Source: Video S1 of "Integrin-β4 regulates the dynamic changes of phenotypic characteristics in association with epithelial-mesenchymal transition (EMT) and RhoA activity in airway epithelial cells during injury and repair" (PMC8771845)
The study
The authors injure airway epithelial cells with ozone or a mechanical scratch, in mice and in culture, and follow marker expression, adhesion, cytoskeleton and cell stiffness. They test whether the adhesion molecule integrin-β4 plays a part in these.

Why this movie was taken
It is the live-imaging part of the basic description of scratch wounds. A confluent layer, starved for 24 h, was scratched with a p200 pipette tip, washed and kept in low-serum medium (1% FBS). The results text says the cells are 16HBE14o- (human bronchial epithelial line); the methods describe this assay with primary mouse airway epithelial cells, so the cell type is not fully certain. No integrin-β4 knockdown is mentioned for this movie. Single panel, phase contrast, 5X objective, no fluorescent marker. The methods give one image every 30 min, usually for about 24 h; no clock or scale bar is seen in the two frames checked.

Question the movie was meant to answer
How do the cells behave after a scratch, and do their shape and position change over time?

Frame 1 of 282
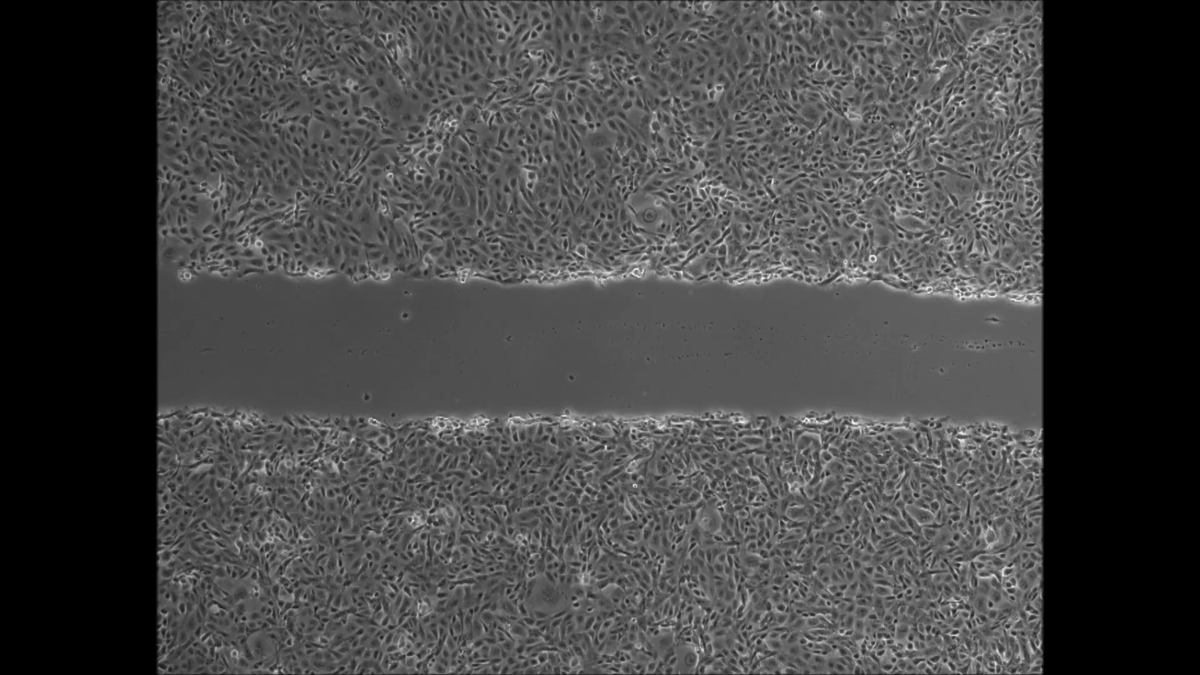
This airway epithelial sheet has just lost a strip of cells, and the survivors on either side have not yet visibly begun to cover it. In a lining of this kind, cells hold their neighbours through cadherin junctions and grip the matrix through integrins; α6β4 binds laminin and, in mature hemidesmosomes, links it to keratin. Work in other epithelia shows that a free edge relieves contact inhibition, and that Rac-driven actin assembly then pushes lamellipodia into the space while followers are drawn along through their junctions. The experiment asks whether these cells respond this way, changing shape and position. Starvation and 1% serum should limit division, so early closure would mostly reflect spreading and migration.

For now the sheet is packed but uneven: small polygonal cells mix with spindle-shaped ones and a few very large, flat cells, so it is not a uniform cobblestone. Both margins are fairly straight, with rounded, phase-bright cells along them, probably damaged, retracted or piled up by the tip. No broad lamellipodia are resolved at this magnification, and cells at the margin share no clear orientation toward the gap. The bare strip holds only scattered remnants, so closure would have to come from the two margins.

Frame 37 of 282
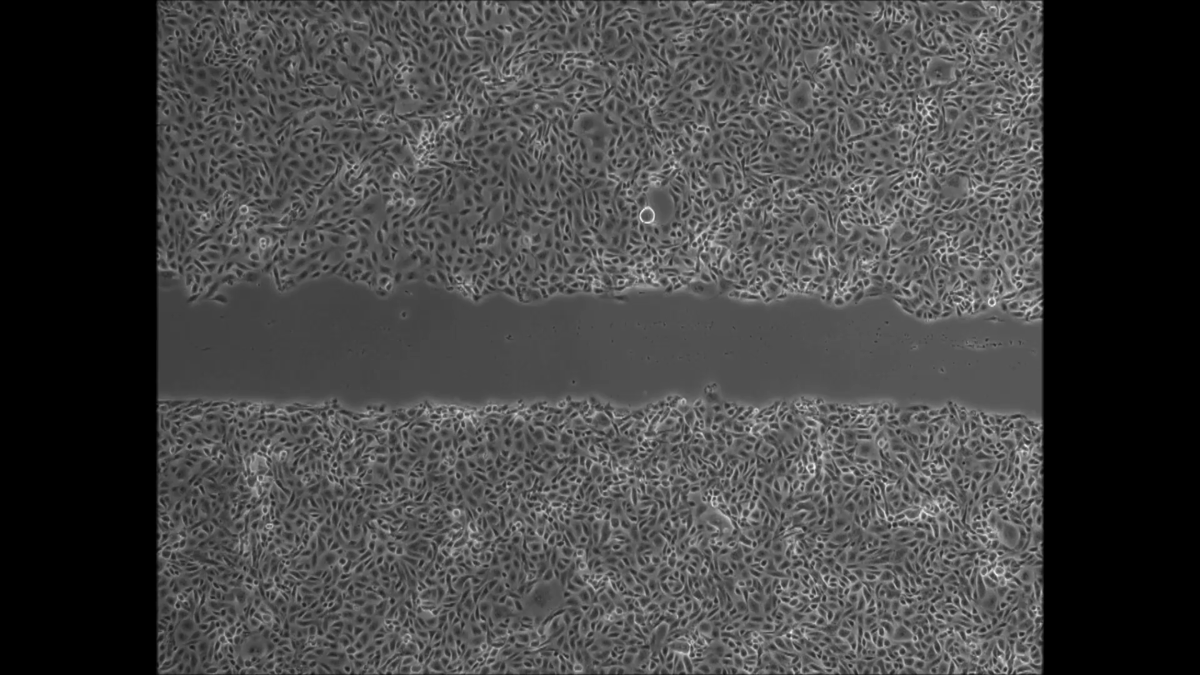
Both sides of the epithelium are now advancing as connected sheets and have narrowed the wound by roughly a fifth, about equally from each side, with remnants in the strip staying put as landmarks. Closure hardly begins in the first half hour and is fastest over the next two hours. The bright rims of frame 1 fade over the same period as marginal cells flatten, which suggests many were retracted or piled up rather than dead. Re-spreading and renewed matrix grip probably came first, followed by crawling.

The upper margin has become scalloped: some groups bulge forward, most clearly toward the right end of the wound, while neighbouring stretches barely move. The lower margin advances more evenly, apart from a small cluster projecting ahead. Few cells break away, so junctions probably still couple edge cells to followers. In other epithelia such lobes form behind Rac-active leader cells, but lamellipodia are not resolved here.

Well behind the upper margin, one very large, flat cell with a prominent nucleus wrinkles and draws up into a phase-bright sphere late in the interval, leaving a smooth patch where it had spread. It has let go of most of its matrix contact; dying and entering mitosis could both look like this. Some division elsewhere cannot be excluded.

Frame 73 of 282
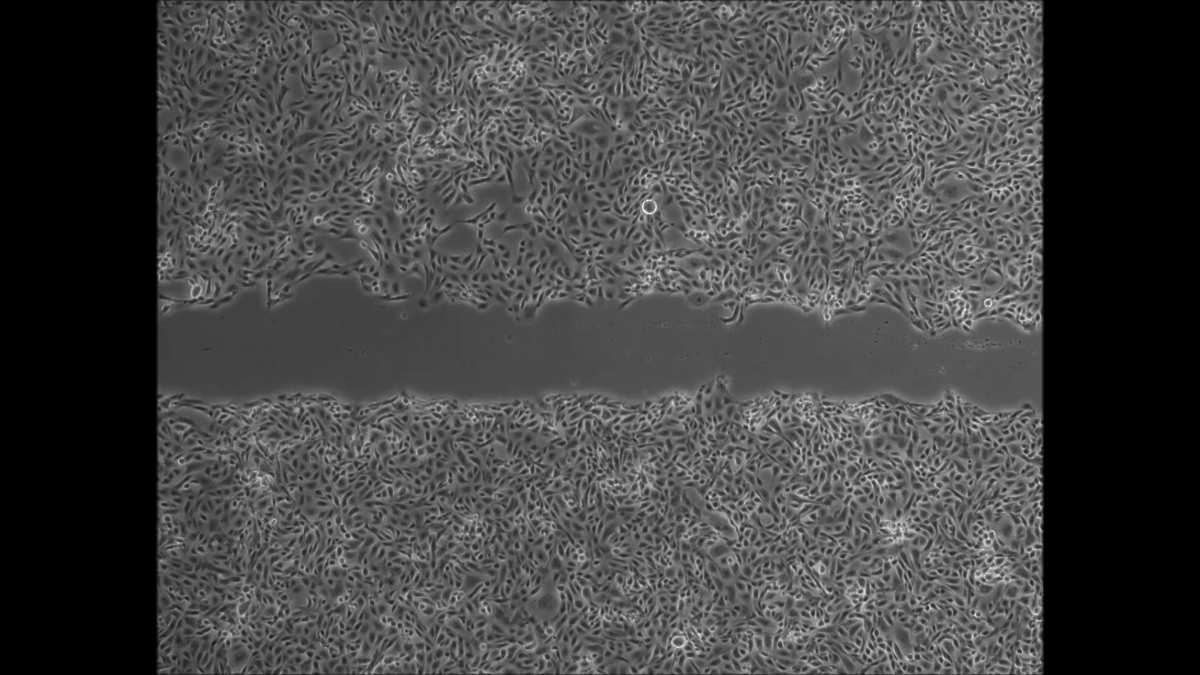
The epithelium is still closing the wound, about a third more slowly than before, and the upper sheet is now stretching and coming apart behind its front. The slowing lies mainly in the lower sheet, whose advance roughly halves; the upper sheet keeps its pace and now supplies about two-thirds of the closure. Its margin is very uneven: the upper-left concave stretch hardly moves while neighbouring groups push forward. Behind this stretch, cells draw apart from about the middle of the interval, leaving smooth openings bridged by elongated cells. Probably forward traction, passed back through junctions, exceeds local cell-cell adhesion or cell supply, so the side that advances most is also the one that thins; local cell loss or very thin, flat cells could look similar.

Along the right half of the upper margin, a few spindle cells extend as a thin prong, and cells beside a concave stretch lengthen obliquely toward the advancing lobe. The lower sheet stays mostly continuous, its projecting cluster now on a broader base of followers, which fits stronger coupling or simply less stretch. Many upper-sheet cells become elongated, as expected if they are being pulled.

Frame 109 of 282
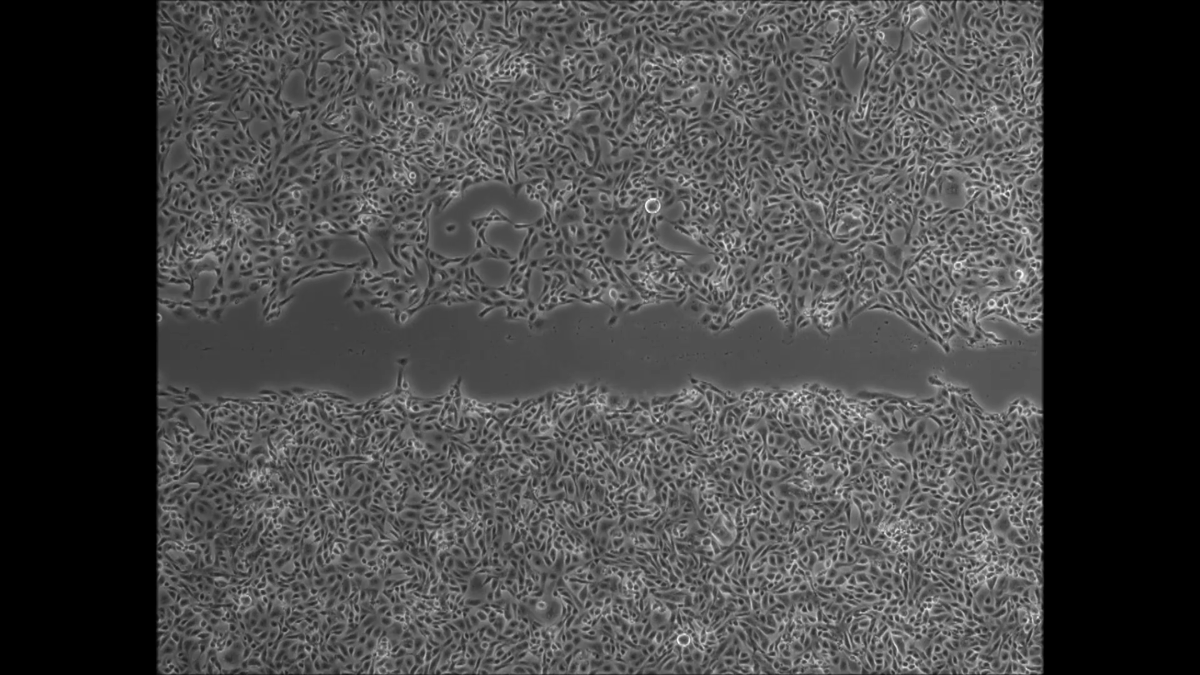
The epithelium now advances increasingly through finger-like groups: the leading quarter of each margin supplies about half of the new cover, while roughly a fifth of the margin stalls. Overall closure is only slightly slower than before. At the right, the upper lobe and the lower projection facing it roughly halve the distance between them without touching. Elongated cells stream obliquely into the upper lobe, which fits followers being pulled through cadherin junctions behind leader-like cells. At the lower left, a thin file of cells grows out from about a third of the interval, then slows, its tip cell barely attached to the sheet. Arcs between fingers are lined by cells lying parallel to the edge; in other epithelia such arcs can carry contractile actomyosin cables, but none can be resolved here.

Behind the upper margin, openings enlarge and join. The strand across the largest one thins and parts early; the cells on one side draw back into a cluster, and one cell is left on a thin tether, then isolated and shortened by the end. This breakage and recoil is the clearest sign so far that the sheet is under tension greater than its cell-cell contacts can hold. The central lower cluster sank back early, so its broader base did not mean lasting advance; leading positions are probably temporary. A rounded cell at the upper margin becomes a joined pair and then blends back in, a probable division.

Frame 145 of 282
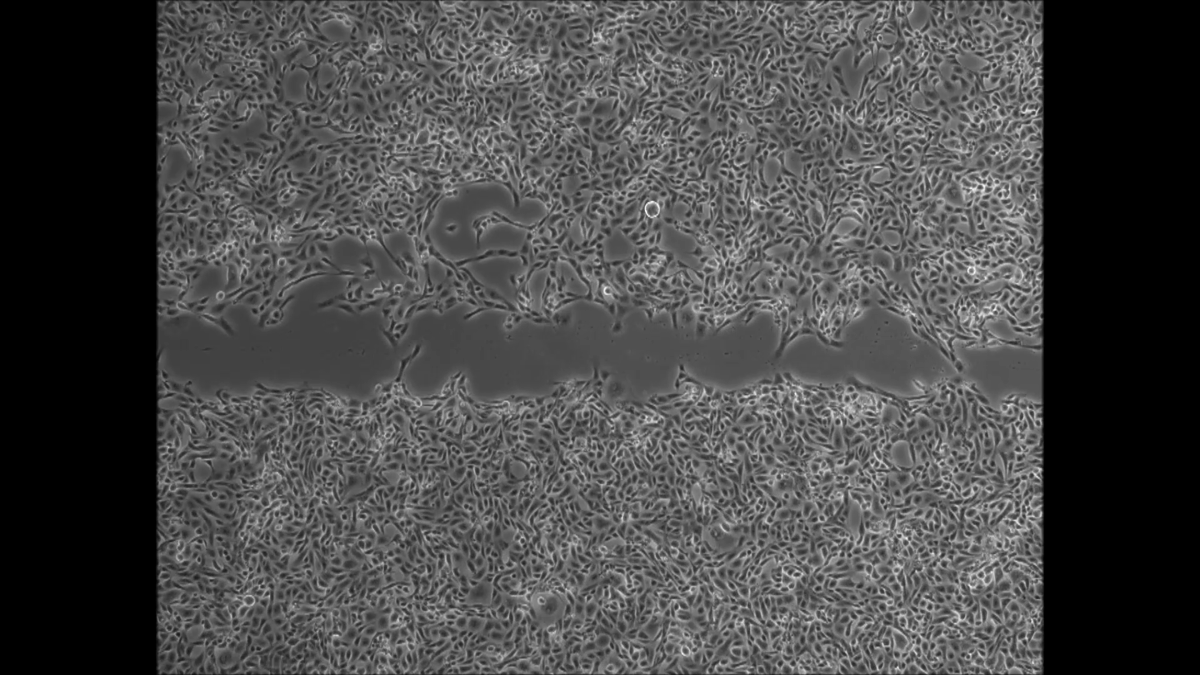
The epithelium is now closing the wound mainly through its fingers, and opposing ones are coming close: the leading quarter of each margin supplies about three-fifths of the new cover, and nearly a third hardly moves. At the right, the upper finger keeps advancing as a thin stream of elongated cells. The slender lower projection facing it sinks into a broader mound early on, so only a sliver of bare surface remains; contact is not clear. At the left, an upper group moves toward the thin lower file, which tilts but holds its reach. A new spindle-cell finger grows from the upper margin left of the right-hand arc. Leading positions thus change hands, probably because protrusion, grip and pull from followers vary locally.

The upper-left concave stretch, long stalled, begins to fill as loose, elongated cells move in, while openings behind it widen. In the central opening a second strand gives way early and its cells spring back into a cluster, merging two openings, so the sheet is still under tension. This looks like redistribution of existing cells more than added supply. A smooth patch also enlarges in the lower sheet behind the right-hand mound, either an opening or a very flat cell, so that side may be under strain too.

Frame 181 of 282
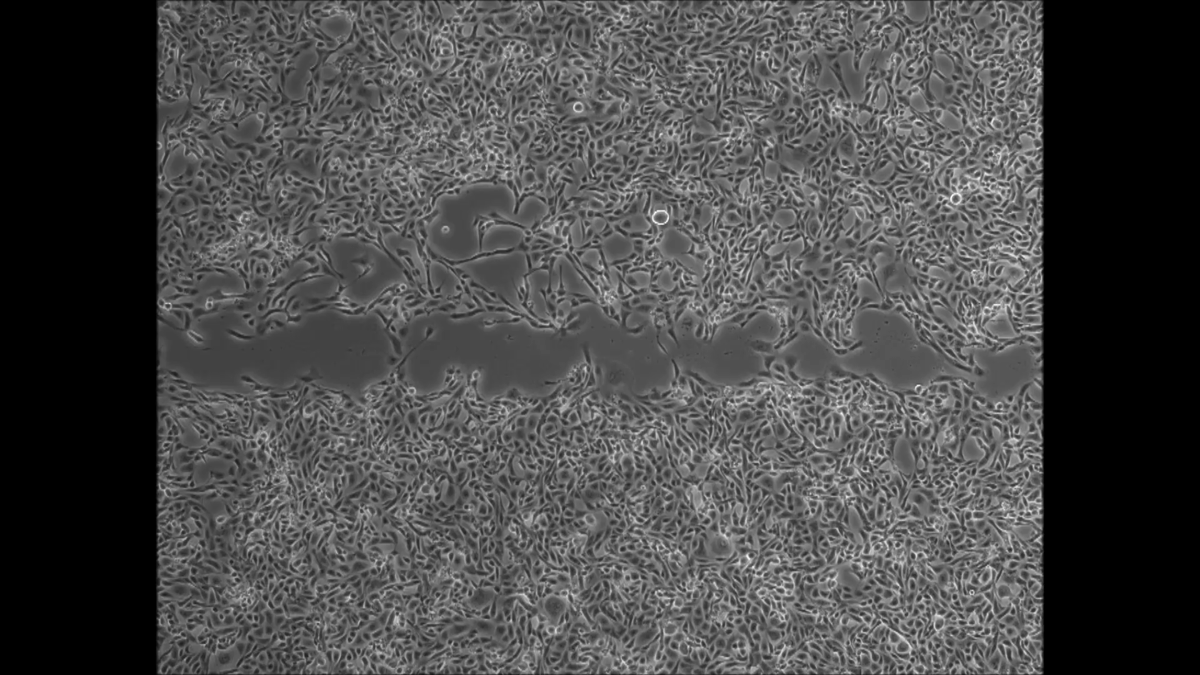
The epithelium is now beginning to bridge the wound where opposing fingers meet, dividing the bare strip into pockets while the arcs between them close more slowly. At the left, the upper group appears to reach the base of the thin lower file, and its tip cell trails off on a very thin process. Right of centre, a thin file from the lower margin stretches almost across the gap, but at the end its front cell parts from the cell behind and lies close to the upper margin, so this link is failing rather than forming. Farther right, the new upper finger spreads and shortens, leaving a flat cell ahead of it. From mid-interval, lower cells rise toward that cell and seem to touch it by the end. The rightmost finger shifts sideways along the lower mound rather than widening into it.

Cells that meet probably form new cadherin contacts, and a bridge could then guide neighbours across, but phase contrast cannot show junctions, and contact may be transient.

Behind the upper margin, cells are drawn into longer, thinner strands as openings widen leftward, so bridging still relies on a stretched sheet. The cell isolated in the central opening lengthens and then rounds up, which would fit weakened grip, death or mitosis. A second smooth patch opens behind the lower mound, strengthening the case for strain there.

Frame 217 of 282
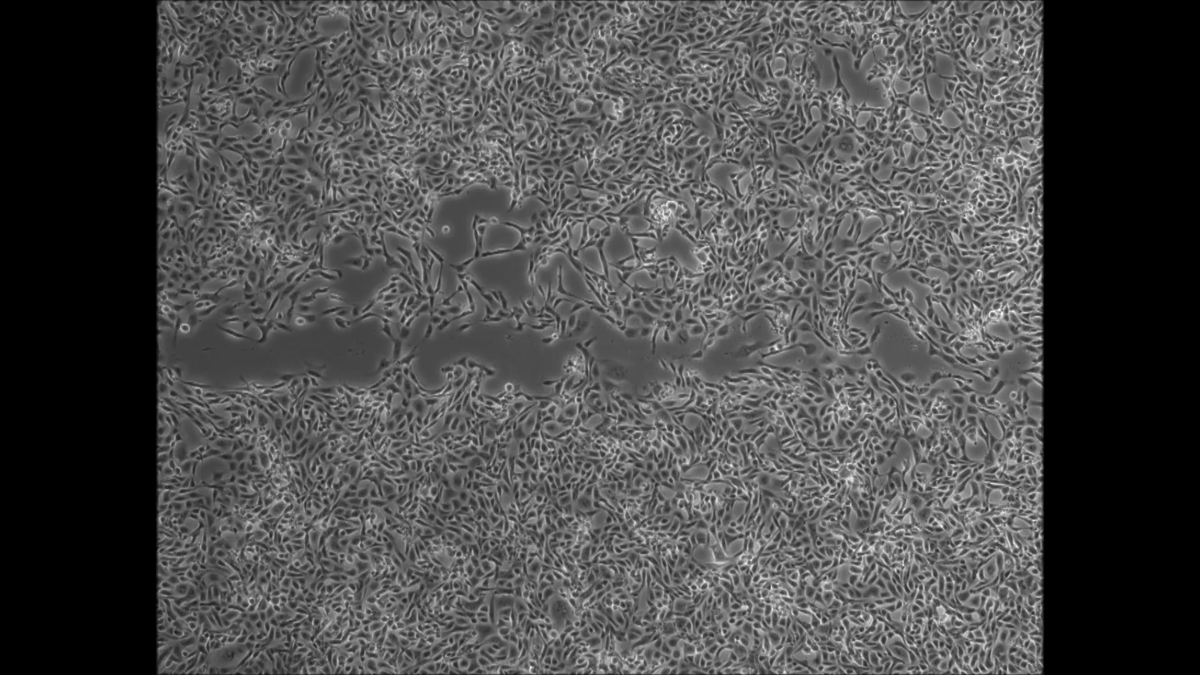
The epithelium has turned some of its first contacts into multicellular bridges and is now sealing the wound pocket by pocket, fastest on the right. There, cells from the new upper finger meet the rising lower cells early, then gradually cover the small pocket beside them, leaving a nearly continuous patch by the end. The neighbouring arc-lined pocket shrinks, and the rightmost finger thickens along the lower mound. Right of centre, contact does not hold: the cell that had parted from the lower file rounds up, respreads as a lone spindle in the gap, and is only joined again when a column of lower cells rises to it late in the interval. The left bridge shortens and thickens as the thin file's tip cell draws in. New junctions probably let neighbours spread sideways where several cells meet, whereas a single-cell link can fail.

The upper sheet's leftward openings partly fill with scattered, shorter cells, reversing their earlier widening. The central openings persist, and another enlarges behind the right-hand arc. In the lower sheet, cells enter the first smooth patch and divide it up, but the second one grows and more appear beside it, so local strain there has shifted rather than eased.

The sphere formed early on by a very large flat cell in the upper sheet breaks into a granular mass in the middle of the interval, after about 14 h rounded, which fits cell death and fragmentation.

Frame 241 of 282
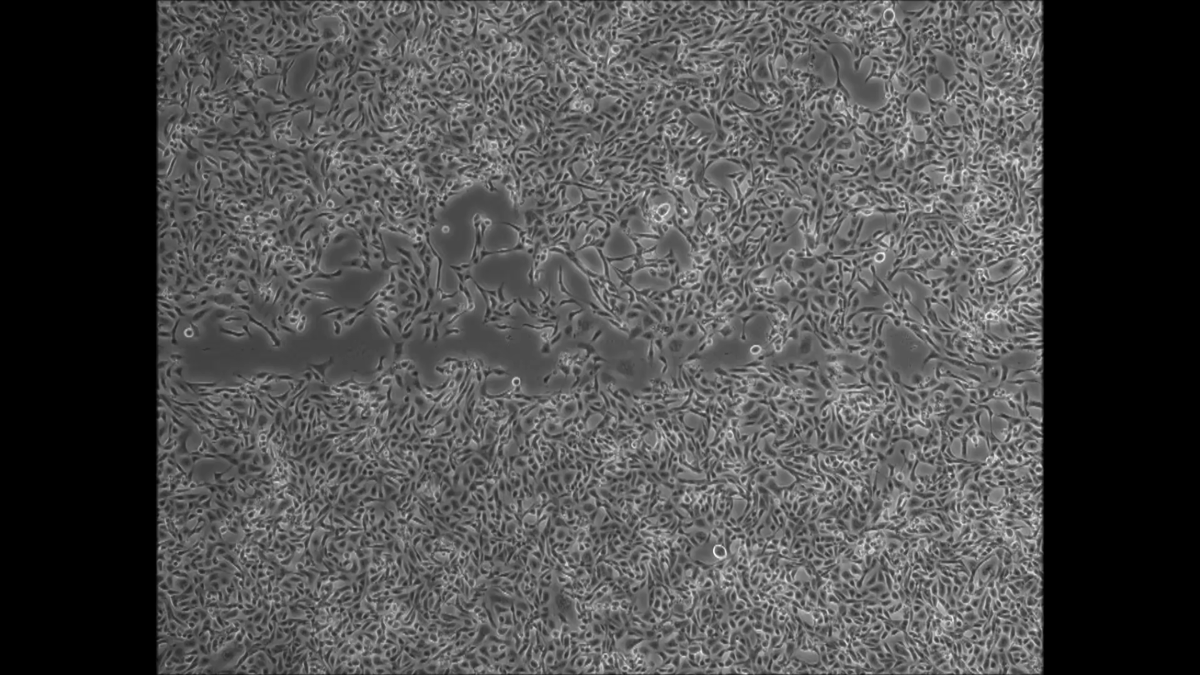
The epithelium keeps sealing the right half of the wound by consolidating its bridges, and the wide left pockets also narrow, by very roughly a fifth, as loose cells extend from above and cells fill in at the far left end. Right of centre, large, flat cells now lie across the former bare surface. The two clearest did not arise there: one was already large and flat at the upper margin in the first hours, and the other came in from the lower margin around the middle of the movie and went on spreading. The margins thus carry unusually large cells into the gap, where strong matrix grip and few crowding neighbours probably let them stay flat. The next pocket shrinks as shorter cells replace the stretched ones beside it, and the right-hand arc draws in slightly.

At the left, the bridge remains but looks thin and has not recruited neighbours, so contact alone does not guarantee sideways filling; follower supply probably matters too. A small new projection rises from the lower margin there.

Behind the upper margin, the opening behind the right-hand arc narrows, whereas a strand across the central opening loses its upper link early, leaving a free end. Three large, flat cells, one in a shrinking pocket, one behind the right-hand arc and one deep in the lower sheet, draw up into phase-bright spheres and leave bare-looking patches. They are therefore cells that have rounded, not floating material; whether they are dying or in mitosis is not yet clear.

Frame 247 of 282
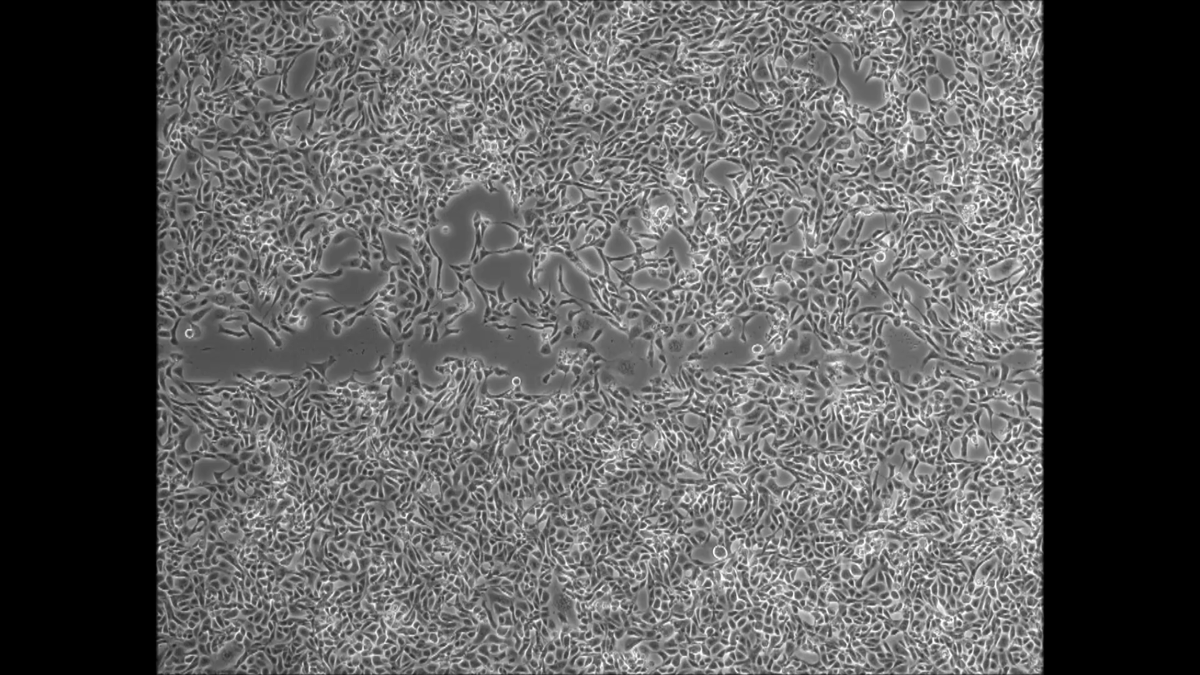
The epithelium shows essentially no movement between these two images, and that probably says nothing about its biology. Cells throughout the sheet are displaced less than a tenth as far as in each of the preceding half-hour steps, even loose spindle cells and tips in the gap, and the left bridge, the right-hand arc, the free-ended strand and the rounded cells all hold their shapes. A living sheet is unlikely to freeze everywhere at once, so the second image was most likely taken within minutes of the first, after refocusing. It cannot test whether bridges or strands are stable.

Cell outlines become brighter and sharper throughout the sheet, even far from the wound, with no matching change in cell positions. This fits the focus change and is not evidence of contraction, rounding or stronger junctions.

